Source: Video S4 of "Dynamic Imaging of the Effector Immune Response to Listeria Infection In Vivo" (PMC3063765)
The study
The authors use intravital confocal microscopy of the intact spleen in living, anaesthetised mice, with blood flow maintained, to film immune cells in the subcapsular red pulp during infection with the intracellular bacterium Listeria monocytogenes (Lm).

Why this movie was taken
It gives a closer look at bacteria and two host cell types at sites of infection. Mice carry both CD11c-EYFP (green, dendritic cells) and LysM-EGFP (shown in blue, myelomonocytic cells: neutrophils and monocytes, which this marker cannot separate in infected mice). They were infected with 2.5×10^5 Lm-RFP (red); TagRFP is driven by the actA promoter, which is on only once bacteria are in the host cytosol. The movie shows sequences at 24 hours and then 48 hours post infection (p.i.), with title cards. Arrows and boxes were added by the authors. The methods give 30 s between images; the printed clock appears to be h:min:s and probably restarts for each sequence (unsure). Scale bar in the 48-hour sequence 100 µm.

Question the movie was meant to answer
Where are the bacteria relative to the two labelled cell types, and what do these cells look like and do at 24 and 48 hours?

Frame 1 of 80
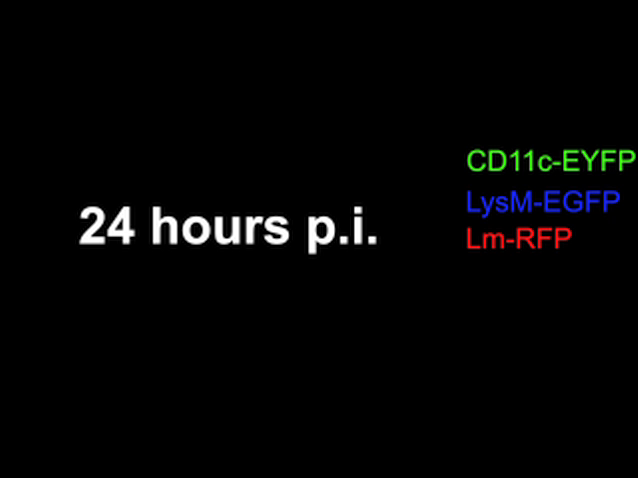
The system is the spleen's subcapsular red pulp, a blood-filtering tissue where phagocytes meet microbes carried in the circulation. In other work, Listeria injected into blood is rapidly captured by splenic phagocytes. Bacteria that escape the phagosome with listeriolysin O reach the cytosol, where PrfA switches on actA, and ActA then drives actin-based movement and spread into neighbouring cells. Because the TagRFP reporter sits behind the actA promoter, it should mark bacteria that have reached this cytosolic stage, while bacteria still held in phagosomes would stay largely dark.

Two host populations are labelled. CD11c-EYFP marks dendritic cells, normally branched, fairly stationary cells that sample antigen and prime T cells, though some macrophages can also express CD11c. LysM-EGFP marks neutrophils and monocytes, which are typically motile and recruited from blood to infected sites by chemokines and other inflammatory signals. The experiment asks which of these cells lie with the bacteria, and how their shape and movement differ between 24 and 48 hours.

No tissue is visible yet: the title card only sets the stage at 24 hours after infection. By then, innate recruitment is probably under way, but the position and behaviour of the cells remain to be seen.

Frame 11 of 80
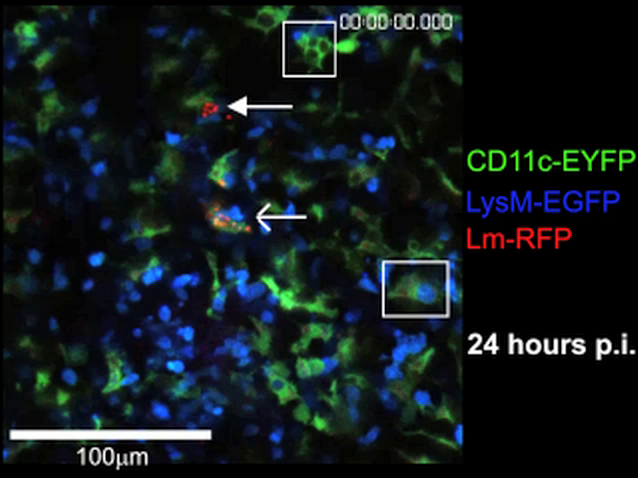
At 24 hours, Listeria occupies a few discrete foci in the red pulp rather than being spread through it. At the open arrow, Lm-RFP puncta lie along and overlap a CD11c-EYFP cell, with a LysM-EGFP cell pressed against it, which suggests an infected dendritic cell (or CD11c-expressing macrophage). At the filled arrow, bacteria form a tight cluster between a dim CD11c cell and a LysM cell, with little overlap of either. Because the actA reporter needs the cytosol, these bacteria are probably inside an unlabelled or weakly labelled host. The more diffuse signal may include macrophage autofluorescence.

LysM cells are already abundant, covering about 9% of the field against about 2% in the study's uninfected movie, so myelomonocytic cells have probably been recruited. Most are rounded and loosely grouped, and many are far from visible bacteria, so they are not yet tightly focused on these foci. CD11c cells range from branched to bulky. One boxed cell surrounds several round, unlabelled spaces about 3 to 6 µm wide, perhaps vacuoles or engulfed cells; another seems to enfold a LysM cell, possibly taking it up. This first time point cannot show motility.

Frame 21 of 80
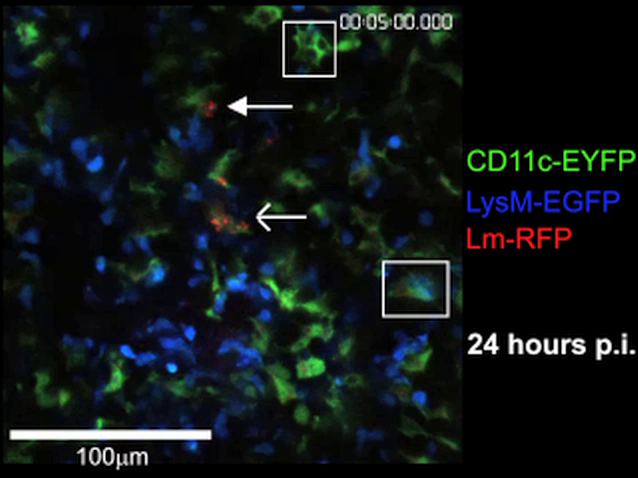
Within five minutes the two host populations separate by behaviour: LysM-EGFP cells patrol, while CD11c-EYFP cells hold their places. Many LysM cells change position between time points and several become elongated, as expected of polarised, crawling neutrophils or monocytes. Their paths do not visibly converge, but some stop at bacteria: LysM cells stay on the infected CD11c cell at the open arrow for about 3.5 min, shifting along it before contact is lost, and others border the filled-arrow cluster until about 4 min. These are single contacts, not stable clustering.

Lm-RFP puncta stay with the open-arrow cell and with its neighbour just above, supporting bacteria carried in or on sessile phagocytes. A lone punctum behaves differently. It appears to one side at 2 min, lies about 8 µm away beside a dim LysM cell at 2.5 min, and fades by 4.5 min. If it is one bacterium, it was probably loosely tethered or displaced by a cell. The filled-arrow cluster stays put; its dimming accompanies a fall in all the labels, so it is not evidence of killing.

The cavity-bearing boxed cell keeps its hollow spaces. In the other box, the LysM body becomes two lobes by 2 min, then spreads into diffuse overlap, compatible with uptake or with cells stacked in depth.

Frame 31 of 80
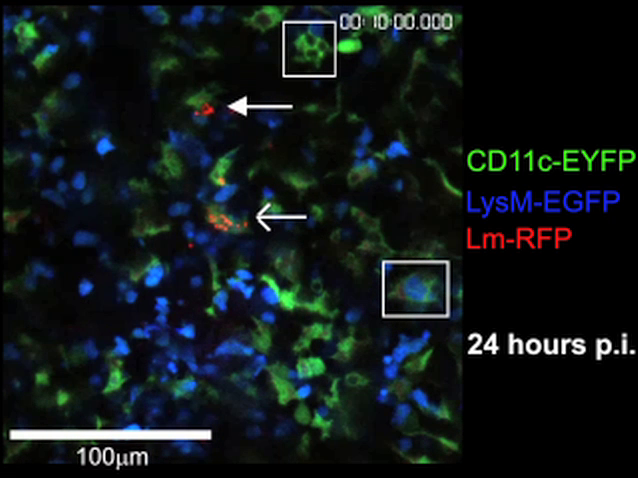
The infected CD11c-EYFP cell at the open arrow stays in place and keeps its bacteria, while LysM-EGFP cells visit and move on. One comes up against its lower edge around 6 to 7 min, stays a couple of minutes, and has left by 10 min, when another lies between this cell and its infected neighbour. Repeated short contacts fit local probing by neutrophils or monocytes, but no lasting cluster forms. Contact length varies: a LysM cell is back beside the filled-arrow bacteria from about 8.5 min, and further away LysM signal stays against a CD11c cell without visible bacteria throughout.

The open-arrow cell still carries about ten Lm-RFP puncta, as it did at the start, so these minutes show neither clear growth nor loss. The filled-arrow cluster brightens again along with the other labels, so its earlier dimming was not loss of bacteria. A lone punctum lies below the open-arrow cell from 9 min, close to where one faded around 4 min. It may be the same bacterium, and it need not mean new spread.

In the right-hand box, the diffuse LysM signal resolves into a rounded body rimmed by CD11c signal. This strengthens the case for engulfment, though a single plane cannot prove it. The cavity-bearing cell persists.

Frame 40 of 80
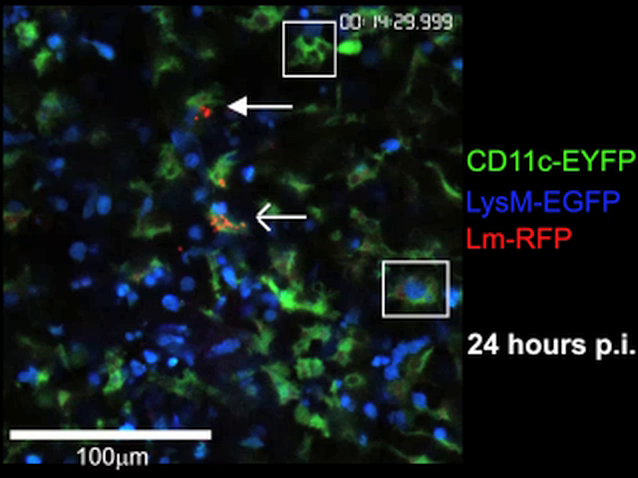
Bacteria stay anchored at the infected CD11c-EYFP cells while LysM-EGFP cells keep turning over around them, though some contacts are now longer. A LysM cell sits against the upper edge of the open-arrow cell from about 11 min to 14.5 min. Another LysM cell borders the filled-arrow bacteria over the same period, in contact that began around 8.5 min, so a single cell may have stayed about six minutes. The open-arrow host neither retracts nor visibly loses bacteria.

At the filled arrow, one Lm-RFP punctum separates from the tight group and by the end lies about 6 µm from it, against the LysM cell. The LysM cell may be pulling on it or taking it up, though overlap in one plane shows neither.

The lone punctum below the open-arrow cell persists. Between 11 and 12.5 min a small LysM cell or process overlaps it, then separates, leaving the punctum about 5 µm from its starting position. Actin-driven Listeria typically move at about 0.1 µm/s (PMC2699634) and could cover that distance too, but the timing makes displacement by the host cell more likely. Uptake is not shown.

The boxed LysM body remains rimmed by CD11c signal, now for minutes, which favours stable enclosure over chance passage. The other boxed cell's cavities look more open, perhaps through membrane remodelling or a focal shift.

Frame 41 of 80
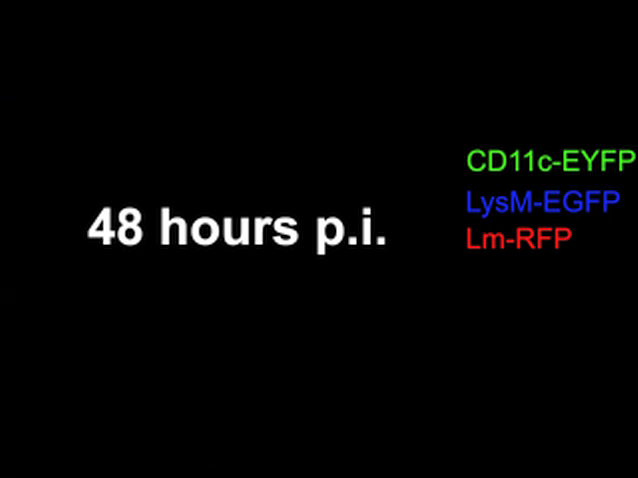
The infection now jumps ahead a day: no tissue is visible on this title card, and the spleen's response between 24 and 48 hours goes unseen. The next sequence probably comes from another animal and certainly cannot follow the same cells, so any difference will compare two stages rather than show one focus changing.

The 24-hour stage ended with bacteria held in a few small foci, largely on sessile CD11c-EYFP cells, while LysM-EGFP cells visited without clustering. In other work, Listeria keeps multiplying in the spleen over this second day, while infected cells and their neighbours release chemokines that draw in neutrophils and CCR2-dependent monocytes, which form dense clusters around bacteria. If that holds here, Lm-RFP foci should be larger, with LysM cells packed around them and less free to roam. Whether CD11c cells still hold the bacteria is the open question.

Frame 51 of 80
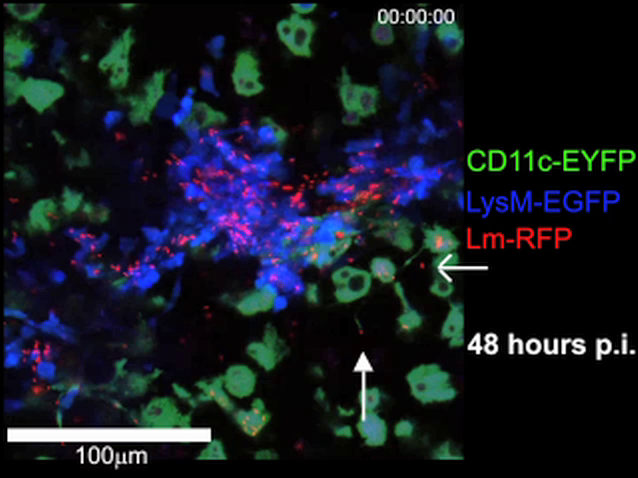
By 48 hours, LysM-EGFP myelomonocytic cells form a dense, branching aggregate packed with Lm-RFP, as predicted. Its core spans roughly 65 by 90 µm, and arms reach well beyond it. Local chemokines probably draw these cells in and hold them; recruitment went unseen here, but another movie of this study is reported to show LysM cells homing toward 48-hour foci. About two thirds of the bacteria overlap LysM signal. Since actA reports cytosolic entry, some may be growing inside these phagocytes, but others could lie in unlabelled hosts or have been released from dying cells. About a quarter have no labelled host in this plane.

Most CD11c-EYFP cells now lie outside the aggregate, many tens of micrometres away, rounded or bulky with cavities up to 8 µm wide, so these are not unique to the boxed 24-hour cell. A few still hold bacteria, including one below the aggregate studded with puncta. At the filled arrow, a thin CD11c process about 15 µm long ends at a single bacterium. This could be an ActA-driven protrusion, which could carry Listeria into a neighbour, or a dendrite touching one. Near the open arrow, a lone punctum lies beside a second process, which carries a bead-like swelling and stretches between two bacteria-bearing CD11c cells. Movement must decide.

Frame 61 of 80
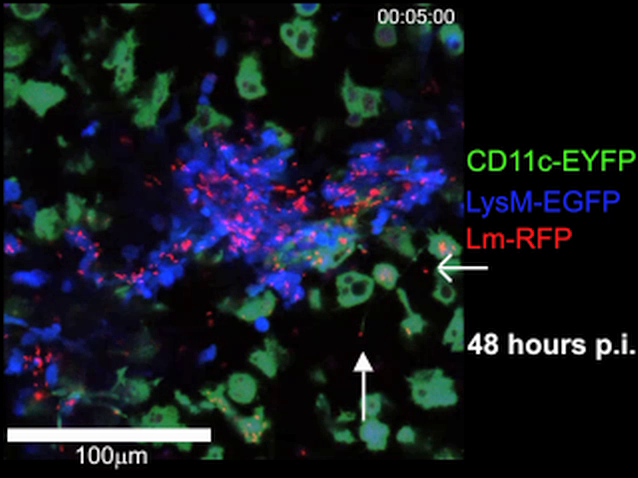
The aggregate behaves as a stable structure with a moving fringe. Its LysM-EGFP core and arms keep their places for five minutes, and most Lm-RFP stays in the same groups within them. Cell outlines along the arms keep changing, so these phagocytes are probably held rather than inert. LysM cells at the margin behave in several ways. Above the core, two hold their positions, one of them over a faint Lm-RFP spot, while another touches a CD11c-EYFP cell bordering the core for about two minutes and then leaves view. At the lower tip, a LysM cell first pressed against a CD11c cell lets go of the cluster around 3 to 4 min and slides off along that cell. No net growth is visible, as expected if the cluster was built over hours.

At the filled arrow, the bacterium stays at the tip of its CD11c process as this bends. Free actin-driven motility would have carried it tens of micrometres, so a dendrite holding it or a stalled protrusion fits better. Near the open arrow, the bead on the second process travels about 9 µm to the spiky bacteria-bearing CD11c cell by 1.5 min. The process then fades briefly, and from 3 min another bead follows the same path at about 4 µm/min. Such one-way traffic fits membrane drawn back along a dendrite or nanotube. The beads show no distinct Lm-RFP, and the nearby punctum shifts only with its neighbours.

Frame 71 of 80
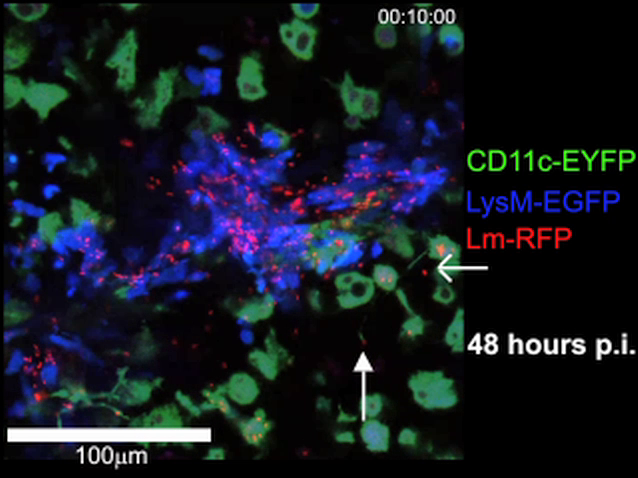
The aggregate is still taking on cells locally while its bacteria stay put. LysM-EGFP cells gather at the far end of the left arm, thickening it against two CD11c-EYFP cells between about 6 and 7.5 min, and remain there at 10 min. Local retention, perhaps through chemokines or adhesion, would explain this. LysM signal also covers more of the bacteria-bearing CD11c cell under the core, suggesting phagocytes are crowding around it, although overlap in depth cannot be excluded. The core's LysM signal thins and leaves some Lm-RFP more exposed, which could be cell rearrangement or a focal shift.

Above the core, further LysM cells arrive from about 5 min and join the two already there, one still over the faint Lm-RFP spot, so even a very small bacterial focus seems able to hold phagocytes. Near the lower-left bacterial group, LysM signal stretches into a thin arch and then shortens, consistent with crawling through a confined space.

The bacterium at the filled arrow remains at the tip of its process, which bends and changes length so that the bacterium wanders over about 9 µm. This is the motion of a flexible tether, not of free motility. Near the open arrow, the second bead reaches the spiky CD11c cell by about 7.5 min, and the process remains as a straight thread rooted there, with another swelling setting out along it around 9.5 min; the nearby punctum hardly moves.

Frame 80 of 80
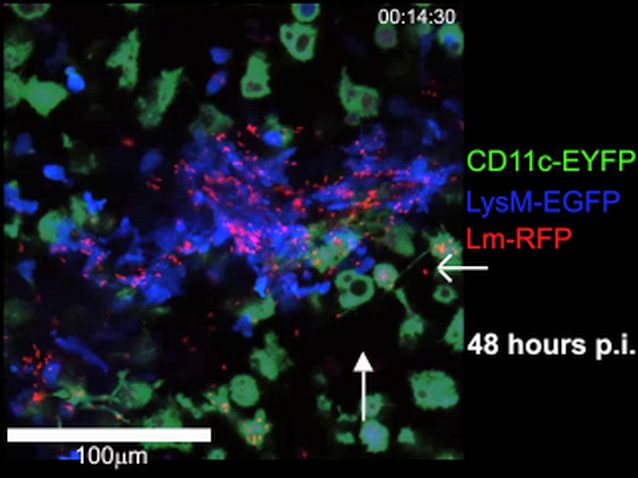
The aggregate keeps its bacteria in place while phagocytes trade positions around it. One LysM-EGFP cell crawls over the top of the CD11c-EYFP pair at the left arm's end to its far side, more than 20 µm in 4.5 min, within the usual range for neutrophils or monocytes. The crowding at this end partly reverses: LysM signal thins beside the pair and over the bacteria-bearing CD11c cell under the core, while cells gather at the arm's lower edge. Retention therefore seems to act on the cluster more than on each cell.

Above the core, a LysM cell again overlaps the faint Lm-RFP spot, which has stayed in nearly the same place, so this looks like a phagocyte held at a bacterium, not one carrying it away.

At the filled arrow, the process shortens toward the cavity-bearing CD11c cell by 11 min, and at 12 min the bacterium lies on that cell's margin, 13 µm from its last position. From 13.5 min a process with a punctum at its tip extends again from the same margin. This looks like one bacterium drawn in and put out on a flexible tether, either a dendrite or a Listeria-containing protrusion. Near the open arrow, a third bead runs along the other process to the spiky cell by about 12 min. By the end the thread spans about 25 µm, nearly bridging two bacteria-bearing CD11c cells, but no bacterium visibly travels along it.

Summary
Listeria in the red pulp lies in small phagocyte-associated foci at 24 hours and in large foci packed with recruited cells at 48 hours. At 24 hours (clock 0 to about 14.5 min), Lm-RFP, which reports cytosolic bacteria, marks a few foci. Two lie on stationary CD11c-EYFP cells, and a third lies beside a dim one. LysM-EGFP neutrophils or monocytes crawl past: after five minutes their footprint overlaps its earlier position by about a quarter, against 60% for CD11c cells. They touch infected cells singly, usually for two to four minutes, although LysM contact at the third focus lasts about six minutes and one bacterium there separates toward the LysM cell. None build a cluster.

At 48 hours, in a separate sequence, LysM cells form a branching aggregate with a core of about 65 by 90 µm, filled with bacteria and surrounded at varying distance by bulky, often cavity-bearing CD11c cells. Over 14.5 min the aggregate and most bacteria keep their places and its LysM area hardly changes, while LysM cells rearrange within the arms, leave the lower tip, roam outside or linger at a faint bacterial spot. Thin CD11c processes stay active: one holds a bacterium at its tip, and beads travel along another. Chemokines and adhesion probably build and hold the cluster, but its assembly, bacterial growth and killing were not seen.

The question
The movie answers this partly. At 24 hours, bacteria lie mainly with sessile CD11c cells, branched to bulky, while mostly rounded LysM cells elongate as they patrol (frames 11 to 40). At 48 hours, about two thirds of visible bacteria overlap LysM signal, fewer than one in ten lie on CD11c cells alone, many of them rounded, and a quarter or more overlap neither (frames 51 to 80). The contrast in organisation and movement is clear within these fields. Which cells actually contain bacteria is not, because overlap in one plane cannot prove infection and unlabelled hosts are invisible. One field per stage, probably from different animals, cannot show that bacteria moved between cell types or separate neutrophils from monocytes.

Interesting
1. CD11c cells contain round, unlabelled cavities, seen in one boxed cell at 24 hours and many, up to 8 µm wide, at 48 hours. One 24-hour cell also rims a LysM body for minutes. These could be engulfed dying cells or vacuoles, but occasional cells in the study's uninfected movie have small cavities too, so they are not specific to infection. Uptake is only moderately likely. Three-dimensional imaging with death and lysosome markers would test it.

2. A bacterium stays at the tip of a CD11c process that bends, draws in to the cell margin by 12 min and, it seems, extends again from 13.5 min. Another process, about 25 µm long at the end, links bacteria-bearing cells, and three beads run along it in one direction at about 4 to 6 µm/min without a visible bacterium. The authors call tethered bacteria in a related movie likely "listeriapods"; dendrites or nanotubes, which in other work connect myeloid cells and can carry bacteria (PMC5788888), also fit. Their role in spread is uncertain. ActA-deficient Listeria with a constitutive reporter, plus membrane and actin labels, could separate these.

3. The LysM cluster persists while cells rearrange, suggesting that retention acts on the group. I am fairly confident of the rearrangement, less so of the mechanism. Photoconverting cluster cells would measure residence, and acute chemokine-receptor or integrin blockade would test what holds them.

